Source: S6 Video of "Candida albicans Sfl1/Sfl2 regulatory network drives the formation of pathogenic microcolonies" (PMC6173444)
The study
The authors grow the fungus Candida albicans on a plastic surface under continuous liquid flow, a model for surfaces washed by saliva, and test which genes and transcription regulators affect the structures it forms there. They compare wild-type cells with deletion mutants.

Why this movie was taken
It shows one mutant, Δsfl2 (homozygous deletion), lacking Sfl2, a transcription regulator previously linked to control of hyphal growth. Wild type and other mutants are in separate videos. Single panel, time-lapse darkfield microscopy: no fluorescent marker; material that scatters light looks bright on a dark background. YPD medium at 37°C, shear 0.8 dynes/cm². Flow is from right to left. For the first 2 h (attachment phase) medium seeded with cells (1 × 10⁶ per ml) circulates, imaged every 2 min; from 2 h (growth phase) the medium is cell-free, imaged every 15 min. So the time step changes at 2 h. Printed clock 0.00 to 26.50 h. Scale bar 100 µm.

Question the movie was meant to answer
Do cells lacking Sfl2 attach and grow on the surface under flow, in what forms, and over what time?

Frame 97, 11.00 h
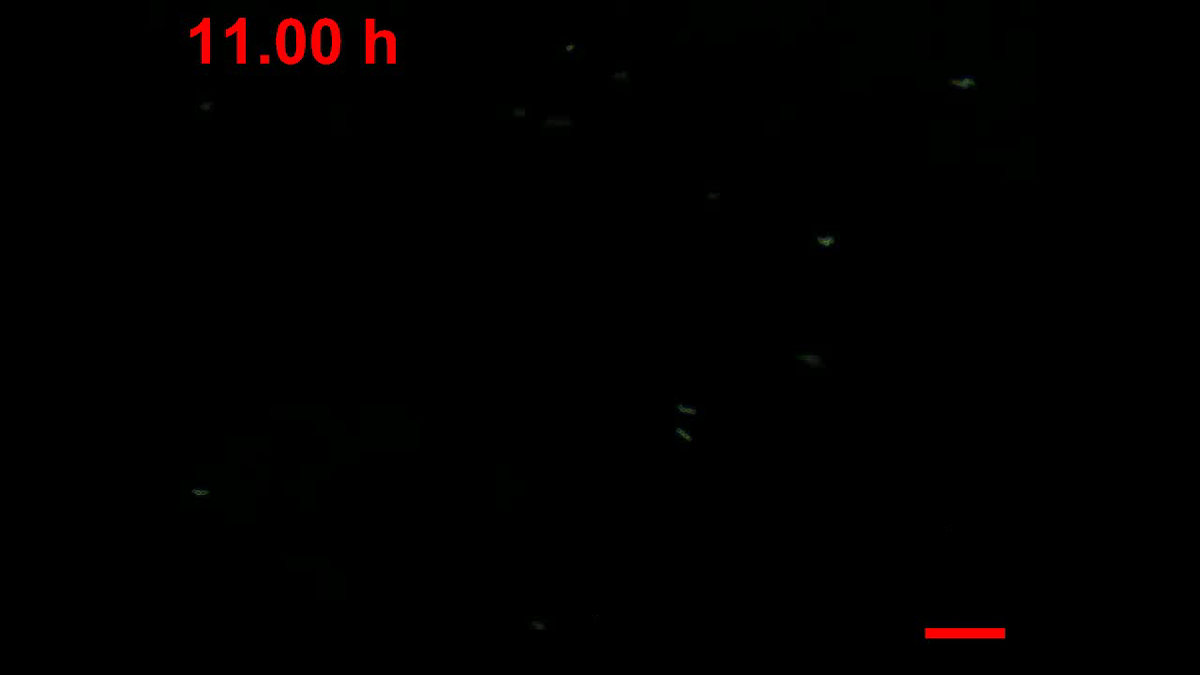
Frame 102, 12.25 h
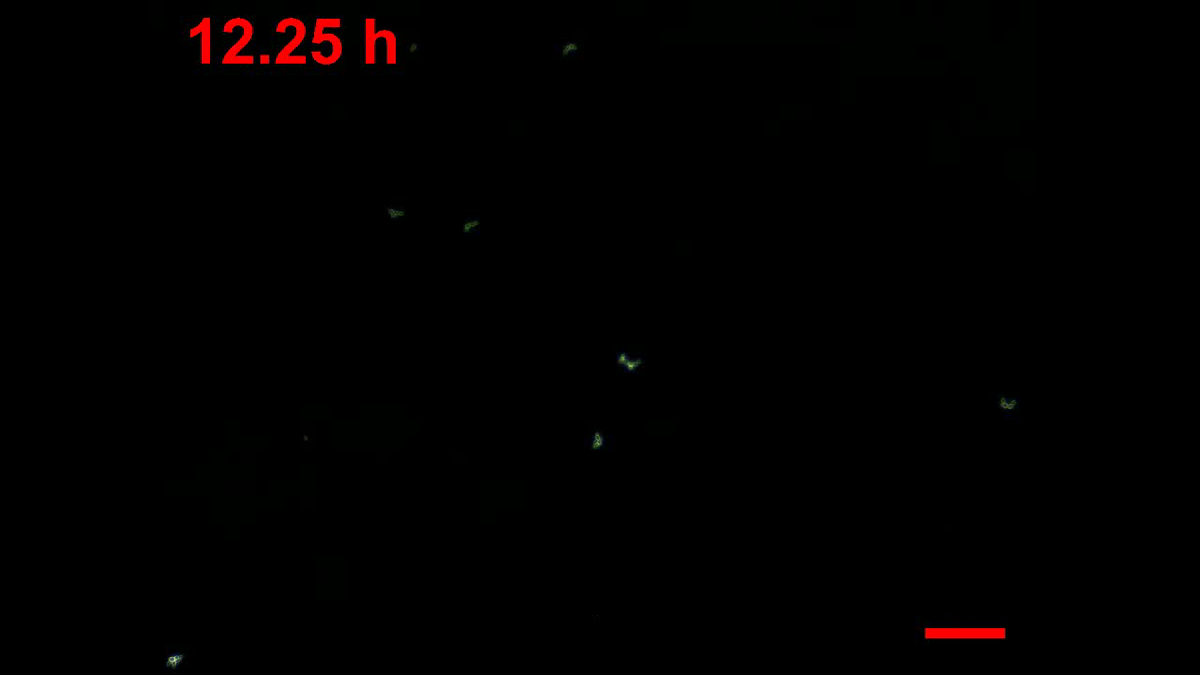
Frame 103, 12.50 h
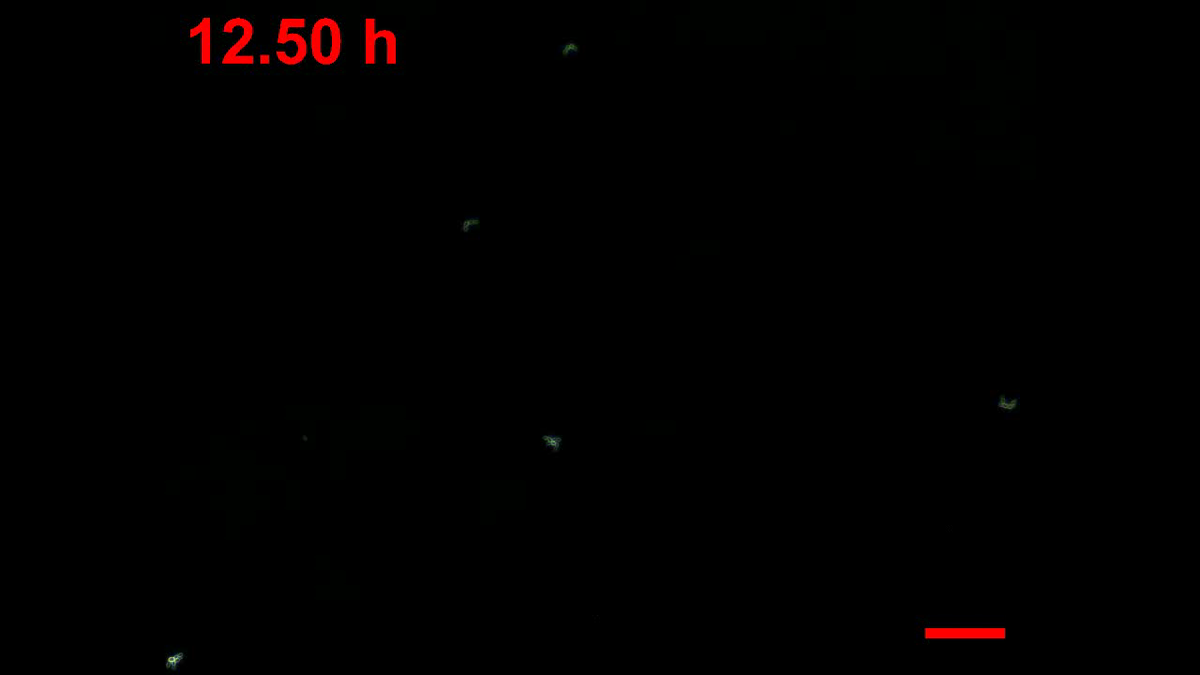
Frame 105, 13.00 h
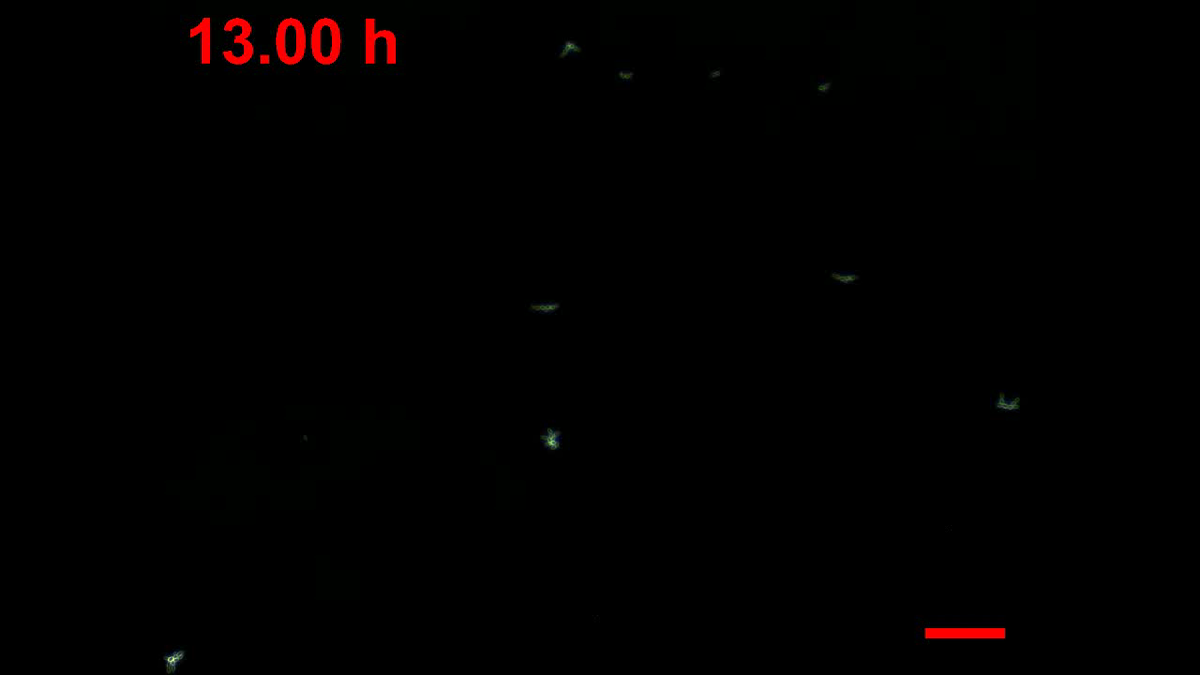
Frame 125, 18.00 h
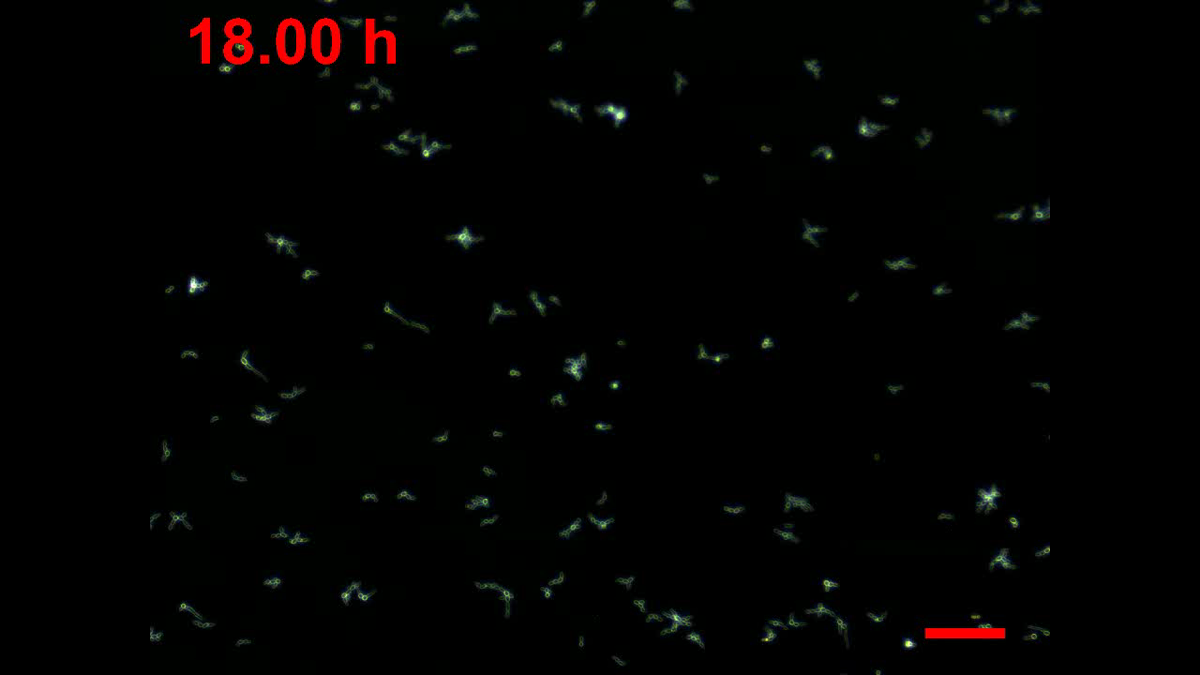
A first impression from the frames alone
The fraction of Δsfl2 groups lost per burst appears to fall as the surface fills. The counts in my notes give more than half of groups lost at 3.25-3.50 h, more than half of the remainder by 4.00 h, and more than half lost or displaced at 15.25-15.50 h. The loss is then about a quarter at 16.75-17.00 h, and about a third of groups but only a fifth of covered area at 19.00-19.25 h. Adhesion could therefore be density dependent. Neighbours may shelter or grip each other, deposited wall material may condition the plastic, or bursts may select better-holding cells. If so, Δsfl2 would lack the ability to hold as isolated founders rather than adhesion altogether, which would explain an empty field early and persistent cover late. The bursts may simply have differed in strength, and late recapture hides losses.

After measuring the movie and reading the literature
Wash-off bursts do not steadily ease with filling
In one movie, yeast lacking the regulator Sfl2 are washed off in sudden bursts (32 counted); average loss is somewhat lower after 16 h, but the bursts do not steadily weaken as the surface fills and crowded groups hold no better than isolated ones.

The question was whether Δsfl2 cells, which fail to hold as lone founders, hold better once the surface fills.

The tests needed were a trend across bursts, a within-burst crowding test, and experiments with graded seeding, pre-exposed plastic and defined shear. The last cannot be run here, so burst strength and cause stay unknown. One result speaks for the reader: pooled loss per step is 0.217 before about 16 h and 0.127 after (permutation p 0.013, though a rank test gives p 0.56). A modest early-to-late drop may be real.

The progressive fall is not. The early readings hold (0.58, 0.75 and 0.60), but on 24, 16 and 20 groups. At 19 h, 0.45 of 107 groups went, more than read; growth and new material left net cover only 16% lower. Bursts the reader omitted took 0.42, 0.42 and 0.37 of 154, 170 and 191 groups between 20.75 and 22.25 h. From 14 h, loss in 26 bursts has no relation to cover (rho 0.02, p 0.94). Across all 32 it is -0.24 (p 0.19), and against time -0.35 (p 0.051).

Comparing groups inside the same burst removes burst strength. Crowded and isolated Δsfl2 groups are lost equally: 0.22, 0.23, 0.23 by density tercile, 3267 group-steps. A planted effect is recovered, so the null is informative. Δrob1 and Δefg1 give the same null. Wild type does not: its crowded groups are lost slightly less (-0.21±0.07, or -0.10±0.06 without covariates).

Sudden losses occur in all three testable other movies, one per strain. In Δefg1 a field 27% covered is stripped in one step, although over its 27 bursts loss is lower at higher cover (rho -0.56, p 0.002), a relation that vanishes among its 18 strong bursts. Longer-resident groups hold better in all four strains with enough groups, least in Δsfl2; selection or strengthening may therefore contribute, without being special to this mutant.

A disturbance in the flow loop is the likeliest cause of the bursts, but this is inference: Methods describe a pump and filters, not a disturbance. Growth and new arrivals may suffice to fill the field; arrivals were not traced.

The source figures and text opened show small, delayed Δsfl2 microcolonies, reduced adhesin-gene expression and lower epithelial adhesion, not loss per burst. The nearest paper, from the same group and flow system, states that dense late biofilms detach at similar rates per biomass to sparse ones. The density-dependent reading is not supported; only a per-group version of that null is added.

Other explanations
1. Density-dependent holding or shelter (about 8% as the main cause in Δsfl2). For: pooled loss falls after 16 h (p 0.013); WT groups with more neighbours are lost less (-0.21±0.07 with covariates, -0.10±0.06 without; n=1998); Δefg1 bursts -0.56. Against: within-burst null in Δsfl2 (+0.06±0.08), Δrob1 (-0.02±0.07, n=1275) and Δefg1 (+0.19±0.24, n=1280); no trend after 14 h.
2. Holding improves with residence, by selection or strengthening (about 35% as a small real effect in Δsfl2). For: log-odds -0.32±0.05 in Δsfl2, -0.84±0.09 Δrob1, -0.98±0.08 WT, -0.58±0.10 Δefg1, so it is general, not special to Δsfl2. Against, in Δsfl2: raw loss by residence nearly flat (0.24, 0.24, 0.20, 0.22); per-burst effect lost without new arrivals (p 0.18), although the model still gives -0.20±0.06.
3. Conditioned plastic (about 5%): needs pre-exposed plastic; cannot be run. The early-to-late drop fits it; the flat loss after 16 h does not.
4. Weaker bursts later: cannot be separated from rival 3 without a flow record; fits the pooled drop equally well.
5. Tracking artefact: chance matches about 5%, corrected at burst level, not within the model.

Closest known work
Nearest: PMC6707306 (opened by search terms), same group and flow system: dense late biofilms detach at similar rates per unit biomass to smaller, more separated ones; it also reports WT adhesion increasing in late growth. Same: loss per biomass against density. Differs: smooth rates, other strains, WT shown at 23 °C, no per-group burst analysis. What is left as new: only the same null, per group within bursts, in Δsfl2.
PMC5715965 (opened by search terms): total detachment rises with biomass because more cells are available, so it is normalised; continuous detachment and reseeding from upstream. WT and Δhog1, not Δsfl2.
PMC2647545 (opened by search terms): a whole early dense biofilm lets go of silicone at 8-9 h; other surface and inoculum.
PMC7712398 (abstract only): a bubble passed over a cell layer as a stress wave; supports plausibility of the burst cause only.

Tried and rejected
Patch correlation including neighbours was replaced by own-mask correlation to avoid a density bias. Pixel persistence, merged adjacent steps, 16 threshold settings in three time ranges, strong bursts only and a planted-effect control were run. Merging chains weak steps (152-155 are four steps of 0.30, 0.18, 0.15, 0.13), so merged values are not single bursts. Larger Δsfl2 groups were lost more (+0.56±0.06), but partial breakage also lowers the match, so this is not claimed. Δrob1 burst loss rises with time (rho +0.37, p 0.02). Standard errors treat groups as independent. At 5-12 h often only 1-8 groups remain. Burst spacing (2-5 frames late) was seen, not tested. One movie per strain.

